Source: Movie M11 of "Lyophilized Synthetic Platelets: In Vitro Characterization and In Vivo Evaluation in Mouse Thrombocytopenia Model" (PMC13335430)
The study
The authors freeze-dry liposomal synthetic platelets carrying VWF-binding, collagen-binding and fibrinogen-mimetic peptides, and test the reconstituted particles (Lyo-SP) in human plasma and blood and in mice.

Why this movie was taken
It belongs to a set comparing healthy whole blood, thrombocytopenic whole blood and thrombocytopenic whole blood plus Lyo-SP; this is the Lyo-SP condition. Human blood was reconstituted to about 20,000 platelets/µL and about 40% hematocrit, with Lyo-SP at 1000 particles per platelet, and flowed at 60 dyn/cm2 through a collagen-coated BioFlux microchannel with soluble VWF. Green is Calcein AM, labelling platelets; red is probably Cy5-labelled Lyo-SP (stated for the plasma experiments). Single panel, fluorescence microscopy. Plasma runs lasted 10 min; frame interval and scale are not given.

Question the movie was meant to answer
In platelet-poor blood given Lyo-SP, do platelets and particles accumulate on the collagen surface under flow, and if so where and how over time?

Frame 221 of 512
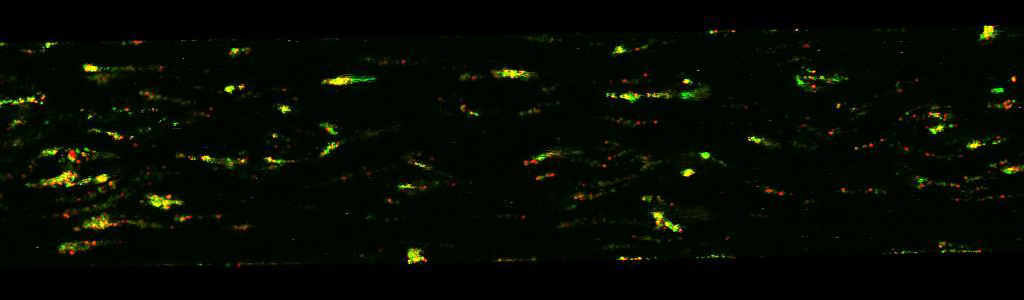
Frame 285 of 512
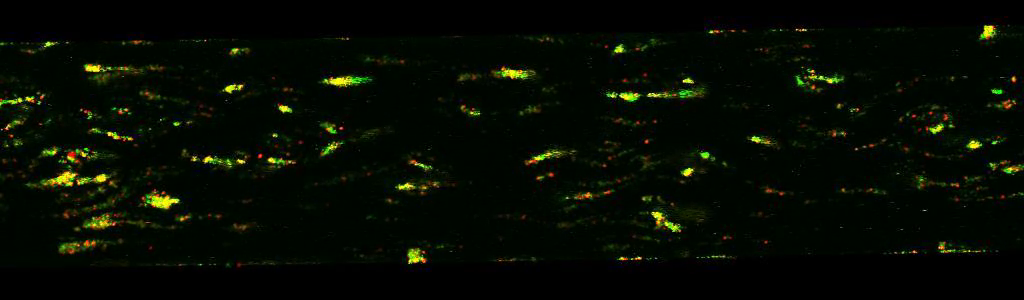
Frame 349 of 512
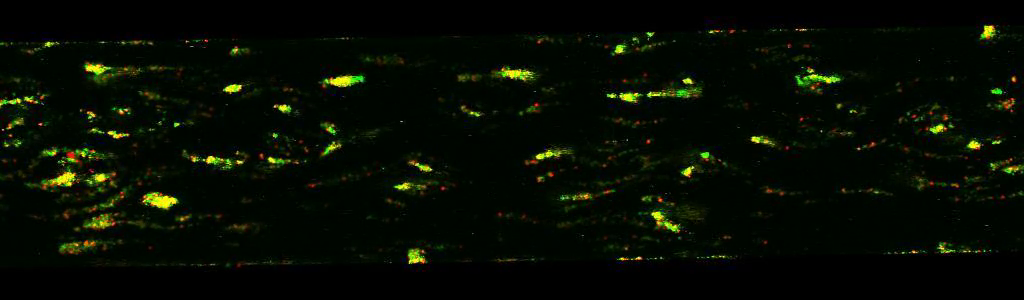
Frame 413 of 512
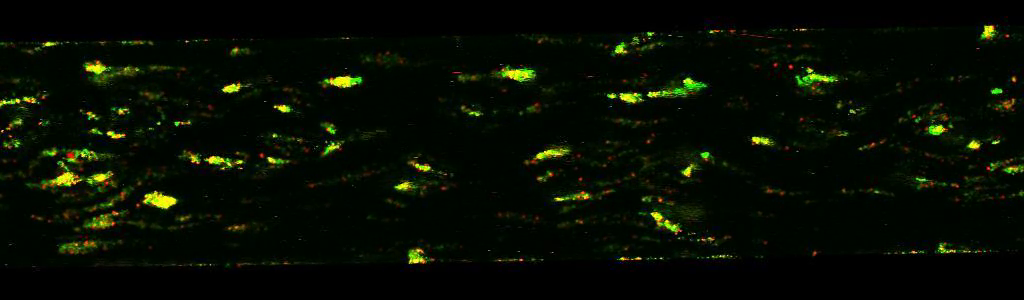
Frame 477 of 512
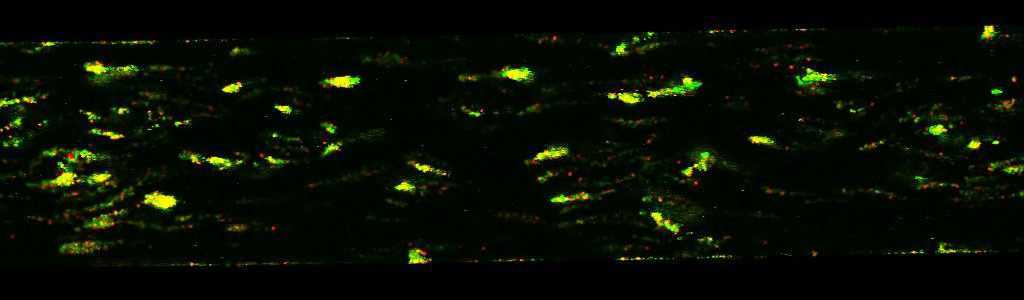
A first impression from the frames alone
Aggregates shorten along the flow and lose their tails while they fill in, as contraction would predict. In the sampled frames, the lower-left aggregate has a thin downstream tail at about frames 208-251. By about frame 340 the tail has mostly merged into the body. By 511 the aggregate is a compact oval, clearly shorter than at about frame 309 by eye, with its downstream tip drawn back and its flow-facing edge slightly receded. Its signal becomes denser over the same period. The tailed aggregate near the upper wall also goes from a long faint tail (about 93-221) to a blunt end by about 439-511. Two ends moving inward as density rises is more specific than shedding, and it revises note 7, which saw no clear shrinkage through frame 349. It is known that activated platelets contract aggregates through actomyosin. It would be new to see this in scarce platelets packed with passive synthetic particles, because the particles would have to carry or tolerate the traction. Erosion of loose tail platelets, calcein leak or defocus could also shorten the outline.

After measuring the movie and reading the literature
Clot tails pull back upstream against the flow
In 17 of 39 trackable platelet clumps the ends drew together, almost always because the downstream end was pulled back against the flow; the same was seen without the artificial platelets, and the likeliest cause, not tested here, is ordinary platelet contraction.

Platelets caught on collagen in fast flow often trail loose strands downstream. Do clumps in platelet-poor blood given synthetic particles contract, or only lose their tails? The decisive test, blocking myosin, is absent, so the motor is inferred.

The tails do shorten. The upper-wall clump goes from 55 to 40 pixels between frames 208 and 509, upstream edge fixed, while total platelet signal rises by half. The lower-left clump draws its tail in by 5 pixels, mostly before frame 280, but its front had grown outward, so it shortens only about 5% after frame 309. "Clearly shorter" overstates that, and clipped cores make the density gain rough.

The refuting test was fixed internal spacing with a vanishing margin. Instead, internal tracks converge in both clumps while a nearby string stays straight. Across the movie, the two ends approach in 17 of 39 trackable clumps and separate in none; pairs of isolated spots give about 10% each way. The movement is nearly one-ended: 13 downstream ends move upstream, but only one upstream end moves inward. Twenty-two clumps do not change, and outlines more often advance than retreat (19 against 15 of 52), because growth continues. Two-ended shrinkage is therefore not the pattern.

Could flow have fallen? Streaking cells persist, with no net loss of spacing across the field. Near the lower-left clump, streak number and spacing do fall late, and tail flutter halves, so local shielding and recoil remain possible. That clump's tail retreated earlier, while spacing there was high.

The particles are not required. In thrombocytopenic blood without them a long tail is reeled in spot by spot; ends converge in 3 of 5 tracked clumps there and 5 of 11 in healthy blood, with 0 and 1 separating. The three plasma movies, one with Lyo-SP, show no excess (4 against 4, 1 against 2, 2 against 2), though two tracked very few. The claim is thus limited to these three whole-blood fields. Red signal follows green in the lower-left clump, but colour bleed-through is not excluded, and load-bearing by particles is untested.

Figures 4 and 5 show endpoint images, coverage and colocalisation, not contraction. Nearest opened work: myosin-dependent compaction of platelet aggregates on collagen and VWF under flow (PMC6416331). Only the particle-laden, platelet-poor setting is left as new.

Verdict: real upstream tail retraction, probably ordinary platelet contraction (about 75%).

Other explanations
- Gradual or local fall in shear with elastic recoil or passive folding, about 15%. For: flutter 0.43 to 0.22; near A streaks per 100 frames 508 to 310 and spacing 59 (peak 78.5) to 48.75 px. Against: whole-field spacing 39.8 at start, 41.5 at end; near B 37 at start, 40 at end; A's tip retreats mostly at frames 208-280, when local spacing was still high (68 px); M10 retracts while spacing rises 44 to 58.5. Spacing is a rough proxy; shear is not measured.
- Erosion or shedding, about 5% as main cause for A and B. Against: convergence and rising total green. But green inside fixed outer tail windows falls (A 4,091 at frame 250 to 858 at 505; B 14,643 at 340 to 10,423), as either inward transfer or loss would give, so some loss is not excluded. In the outline survey some retreats elsewhere came with falling signal.
- Lateral zipping of strands by new arrivals: likely contributor; B thickens 11 to 14 px.
- Drift, focus, leak, repeated frames, about 5%. Against: checks.

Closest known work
- PMC6416331 (opened by passages), nearest: human platelet aggregates on collagen/VWF posts contract under flow; blebbistatin reduces force and leaves larger, less compacted aggregates. Same: aggregates on collagen/VWF contracting during flow. Differs: post sensors; passages read do not mention synthetic particles or tracked tails.
- PMC9192180 (opened by passages): aggregates on collagen shorten globally and locally, but after flow stops.
- PMC10877441 (opened by passages): states low-dose blebbistatin abolishes thrombus contraction but not buildup.
- PMC7368055 (abstract only): platelet adhesion primes thrombus contraction under flow.
- Ono 2008, Blood: seen only as a cited reference, not opened.
Left as new: only the setting (20,000 platelets/µL blood with Lyo-SP, tails drawn in during 60 dyn/cm2 flow).

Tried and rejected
- First automated strain survey kept too few tracks (3 in M11, 0 in M10); replaced by the end-tracking survey.
- First high-pass kymograph was display-saturated; replaced by a check.
- Fixed-threshold tip survey: mixed; its largest movements include merging or splitting objects; counted as contrary evidence on outlines.
- Per-pixel log red/green ratio returned no values; only the correlation and tail ratios were used.
- Particle requirement: rejected by M10 and M9. General two-ended shrinkage: rejected, 1 of 39.

